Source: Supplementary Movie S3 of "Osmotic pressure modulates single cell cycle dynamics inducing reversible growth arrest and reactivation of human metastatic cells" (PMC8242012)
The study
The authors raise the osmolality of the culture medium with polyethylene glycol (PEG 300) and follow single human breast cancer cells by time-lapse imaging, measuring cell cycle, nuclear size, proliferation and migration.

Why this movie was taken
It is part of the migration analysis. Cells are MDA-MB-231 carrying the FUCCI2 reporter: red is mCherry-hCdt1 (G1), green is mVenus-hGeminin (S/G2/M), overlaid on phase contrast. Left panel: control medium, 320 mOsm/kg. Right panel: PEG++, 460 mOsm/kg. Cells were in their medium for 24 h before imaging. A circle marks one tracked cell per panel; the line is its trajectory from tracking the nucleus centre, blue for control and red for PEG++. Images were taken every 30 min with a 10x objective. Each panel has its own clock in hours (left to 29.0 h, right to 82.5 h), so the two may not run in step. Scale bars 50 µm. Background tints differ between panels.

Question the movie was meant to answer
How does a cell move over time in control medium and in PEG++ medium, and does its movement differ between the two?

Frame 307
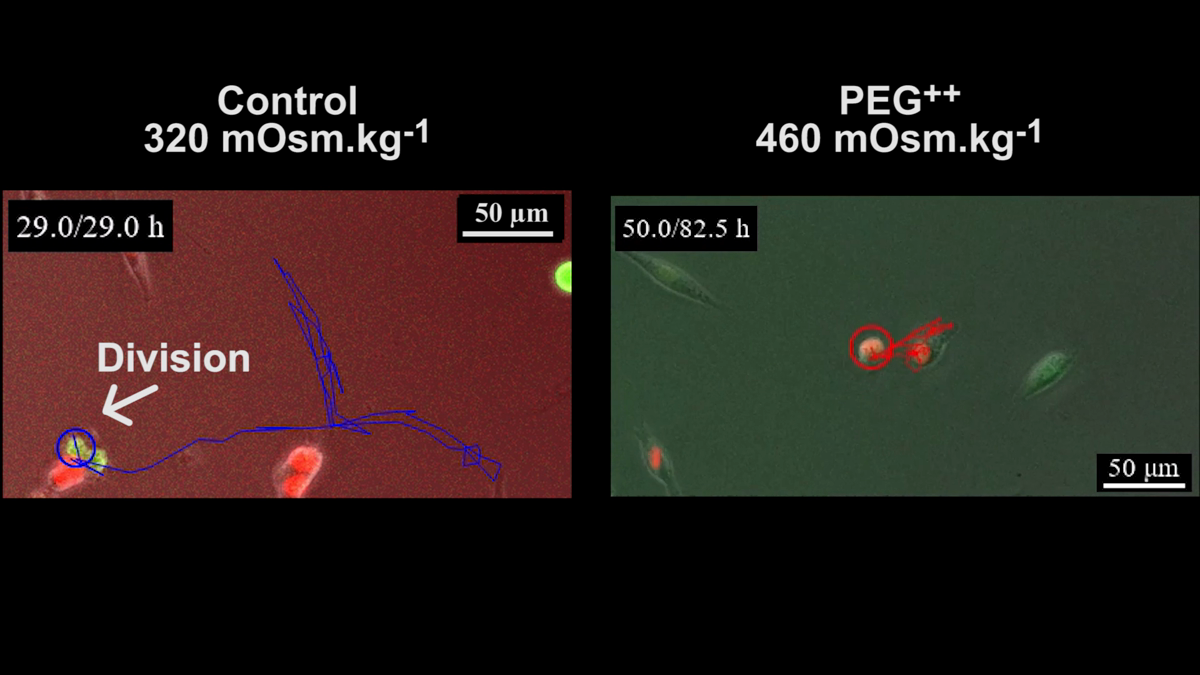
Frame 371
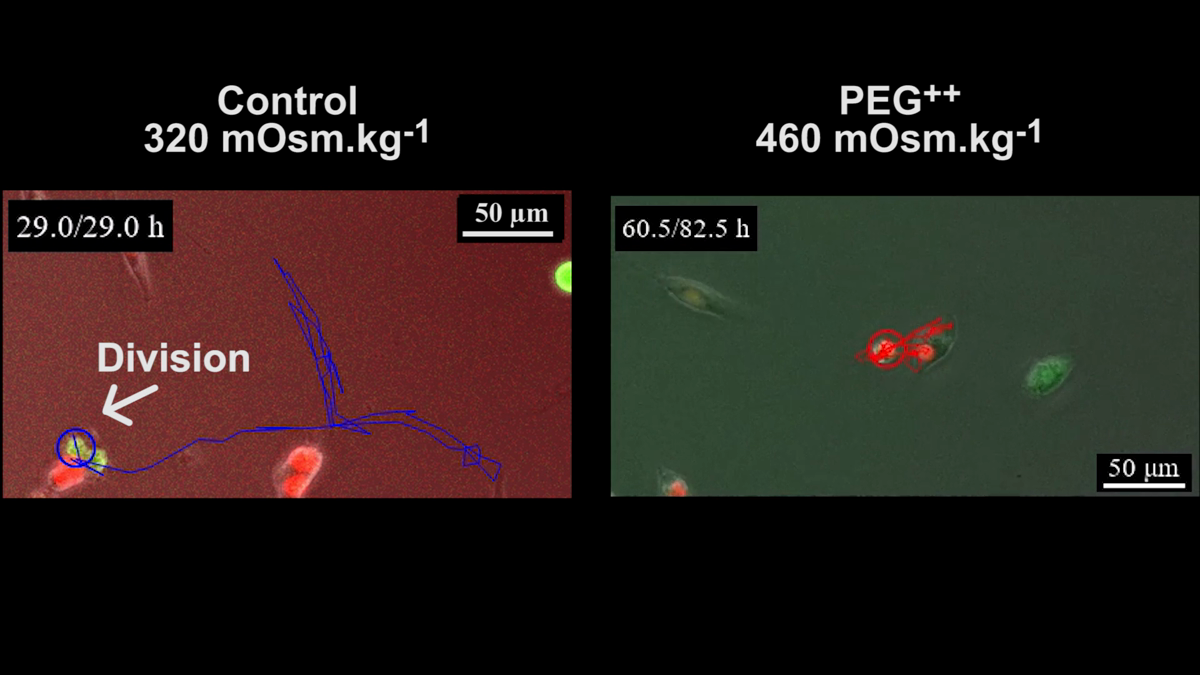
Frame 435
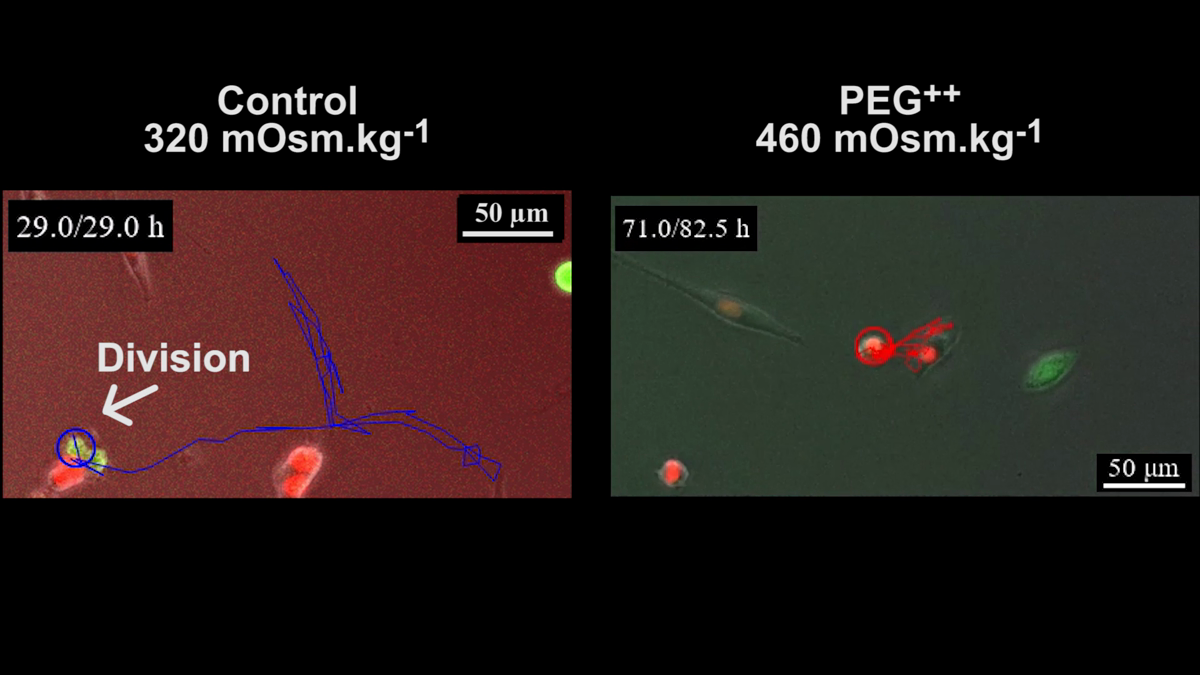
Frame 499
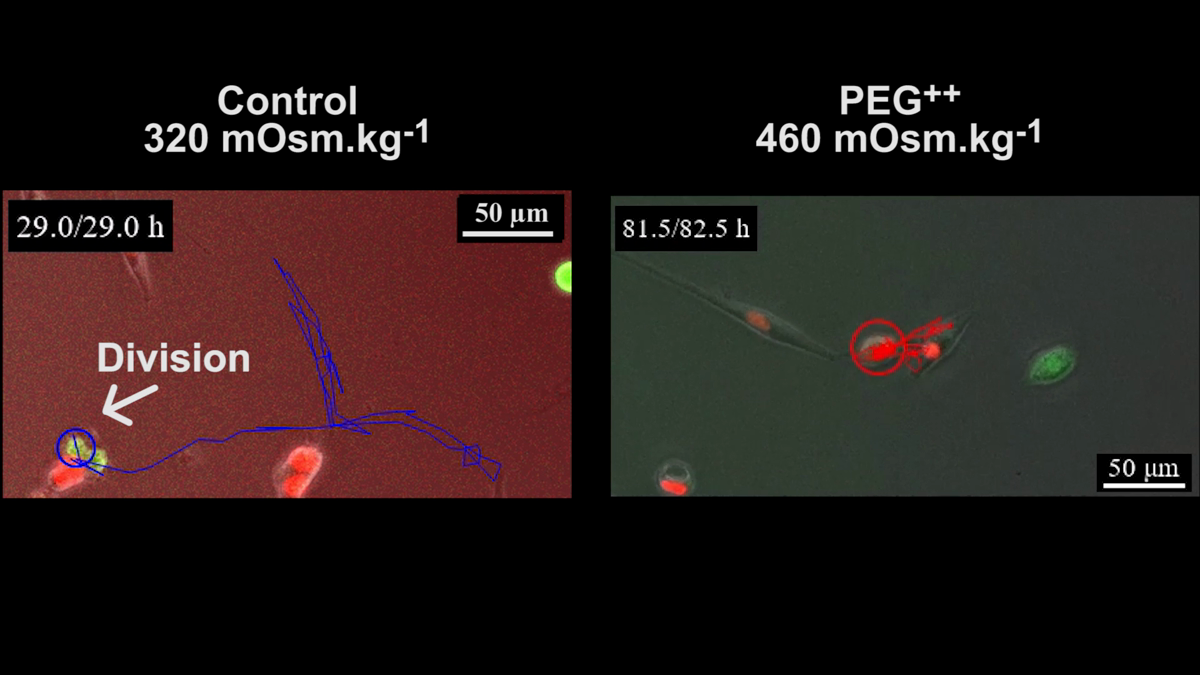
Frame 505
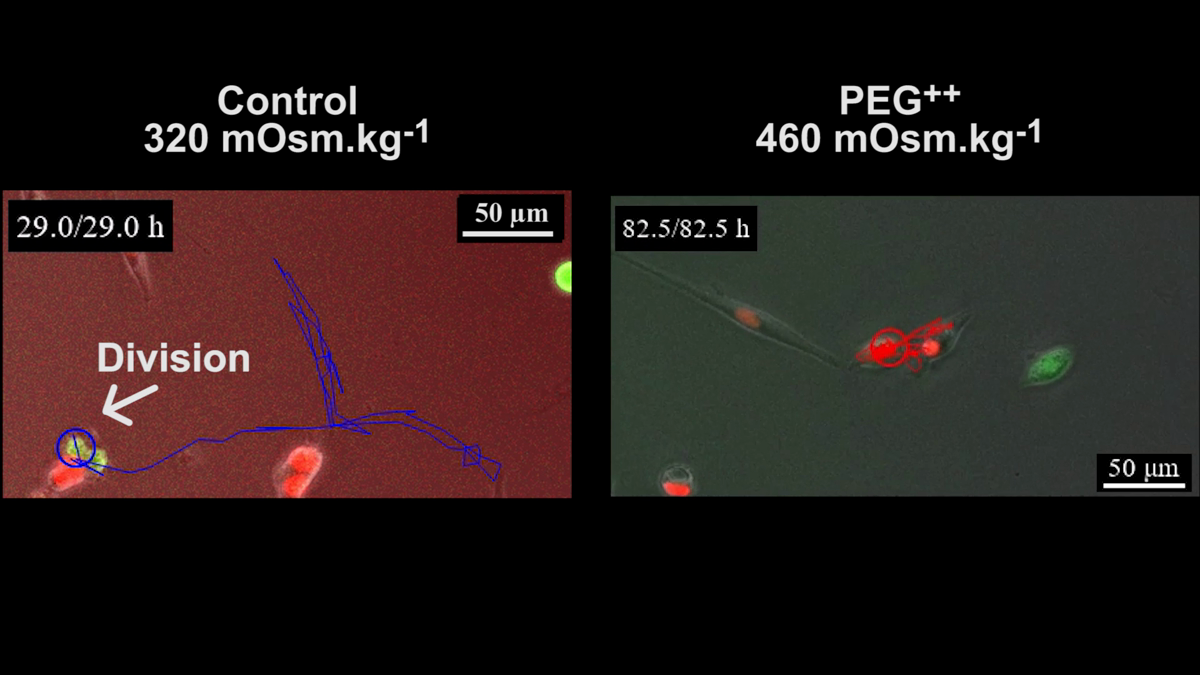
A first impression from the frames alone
A PEG++ cell changes from nuclear hGeminin to hCdt1 over about a day with no division in view. Seen: the nucleus carries hGeminin signal around 50-56 h, is mixed around 61-66 h and is mainly hCdt1 by about 80 h, in one elongated cell whose nucleus stays single. Established: hGeminin is normally destroyed by APC/C around mitotic exit, and G1 cells then accumulate hCdt1, usually within hours; the control daughter shows hCdt1 by about 4 h. Inference: the cell either divided before entering and clears hGeminin very slowly, or it left S/G2 without mitosis through early APC/C-Cdh1 activation, which would leave a G1-like cell with replicated DNA. The slow change resembles the retention in one tracked sister, so slow hGeminin clearance may be a common feature of PEG++ cells.

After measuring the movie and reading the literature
Green-to-red change fits slow G1, not skipped mitosis
One cell in high-osmolality medium turns from faint green to red over about 35 hours because its G1 marker builds up slowly over a weak green residue, a pattern that the authors' own Movie S2 and Figure 2C show after an ordinary division.

What cannot be tested here comes first: the cell's history before about 46 h lies outside the crop, and no DNA stain exists. The conclusion therefore rests on one cell and its match to cells with known births.

In FUCCI2 cells green hGeminin marks S/G2/M and red hCdt1 marks G1, so green-to-red normally means division. The first reader saw a PEG++ cell make that change over about a day without dividing in view, and asked whether it skipped mitosis or clears hGeminin very slowly.

The colour change is real. One spindle cell stays elongated with one nucleus to 82.5 h; for about two hours its nucleus sits at the crop edge, but its process stays extended. Red rises steadily from 6 to 77 display units, 1.9 per hour. Green is weak: 17-22 units from 48 to 73 h, almost flat, then about 10. Newly divided cells in the same panel read 105-148. So this is a faintly green nucleus filling slowly with red, not a strongly green one losing its signal. The panel's green tint also fades, yet a neighbour grows greener over the same hours, so display drift is not the whole story.

Two of two PEG cells with visible divisions that could be followed show the same sequence. In Movie S2, the authors' G1-arrested example, green falls to 14-25 by 6-14 h and red climbs for 60 h through yellow and orange. The un-circled sister here keeps green past 10 h, then turns orange. Fig. 2C plots this for 'G1 incomplete' cells. Nuclear area, 71-85 µm², is about 10% above the S2 cell's 63-76, not grossly enlarged.

Evidence against: this cell's residue lasts longer than in S2; Fig. 6A's arrested PEG+ trace has almost no residue; and I could not measure control clearance. Slow hGeminin clearance as a common PEG++ feature is thus not established.

The best explanation is a cell that divided out of view and is in prolonged or arrested G1, about 80%. Skipped mitosis, about 8%, is known under etoposide with tetraploid red nuclei (PMC3277280), and G2 exit by APC/C-Cdh1 is known after DNA damage (PMC5418196). Nothing seen favours it: no high-green stage and no green collapse as red appears. Background tint probably contributes to the residual green.

The paper plots these kinetics but does not discuss the residue, this bystander or ploidy. The finding is ordinary for this experiment; only raw uncropped images or DNA content could add to it.

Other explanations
1. Mitosis skipped from S/G2 by early APC/C-Cdh1 activation, leaving a 4N G1-like cell: about 8%. For: no division in view; Fucci2 nuclei going yellowish green to red without division are documented under etoposide (PMC3277280); green is longer-lived than in S2. Against: no high-green stage seen after entry; green stayed flat for about 25 h while red rose, not a collapse; the same sequence follows division in S2; nuclear area 71-85 against 63-76 µm². Untested: DNA content, history before 46 h.

2. Green is mostly background, autofluorescence or display tint and only the red rise is biological: about 8% as the main account, and a likely contributor in any case. For: background green falls 22 to 13. Against: nuclear green exceeds cytoplasm by 13-19 units from 48 to 73 h. It would still be a slowly reddening G1 cell.

3. Early S phase reversing to G1: about 2%. Against: red never shows a sustained fall, whereas S phase should destroy hCdt1 and raise hGeminin.

4. Mitosis during the 53.5-55 h absence, or exchange with another cell: about 2%. The process stays in view and extended, and nuclear colour is continuous.

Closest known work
Nearest: PMC8242012 (opened), same cells, medium and reporter; Fig. 2C and Movie S2 show the same slow change from an observed division. Left as new: only that this bystander's division is out of view, and the unexplained length of its faint green (about 25 h).

PMC3277280, Sakaue-Sawano 2011 (opened by passages): Fucci2 NMuMG nuclei go yellowish green to red without division under etoposide; FACS shows 4C red cells. Same colour end points; differs in drug, cell line, proven bypass and large nuclei. In HeLa/Fucci2 mVenus disappears rapidly in late M.

PMC5418196 (opened by passages): p21- and APC/C-Cdh1-dependent exit from G2 after DNA damage, the mechanism of rival 1; no osmotic stress in the passages read.

PMC3083515 (abstract only): geminin present in G1 of mouse pluripotent cells; a different cell type. I found no paper on hyperosmotic mitotic skipping in FUCCI cells, but the search covers titles and abstracts only.

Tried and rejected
Frame splicing and jumps: no large frame-to-frame change in the PEG++ panel. Identity swap while out of the crop: rejected by continuity. Global colour rescaling as sole cause: rejected because the right-hand cell's green rises while this cell's falls. Finding the uncropped field in Movie S1: looked at 0-6 h, no convincing match, not exhaustive. Red in the tracked daughter: unusable, circle and track are red. Sister's nuclear area: segmentation merged with the track (760 µm²), discarded. Control clearance: brightest-spot search in the control panel gave green 114-193 and mixed neighbouring cells and the blue track, so a PEG++-specific slowing of clearance is not shown. A few Movie S2 readings landed on neighbours (e.g. 35.5 and 68.5 h) and were not used; at 0-3 h the spot may belong to either mitotic pair.

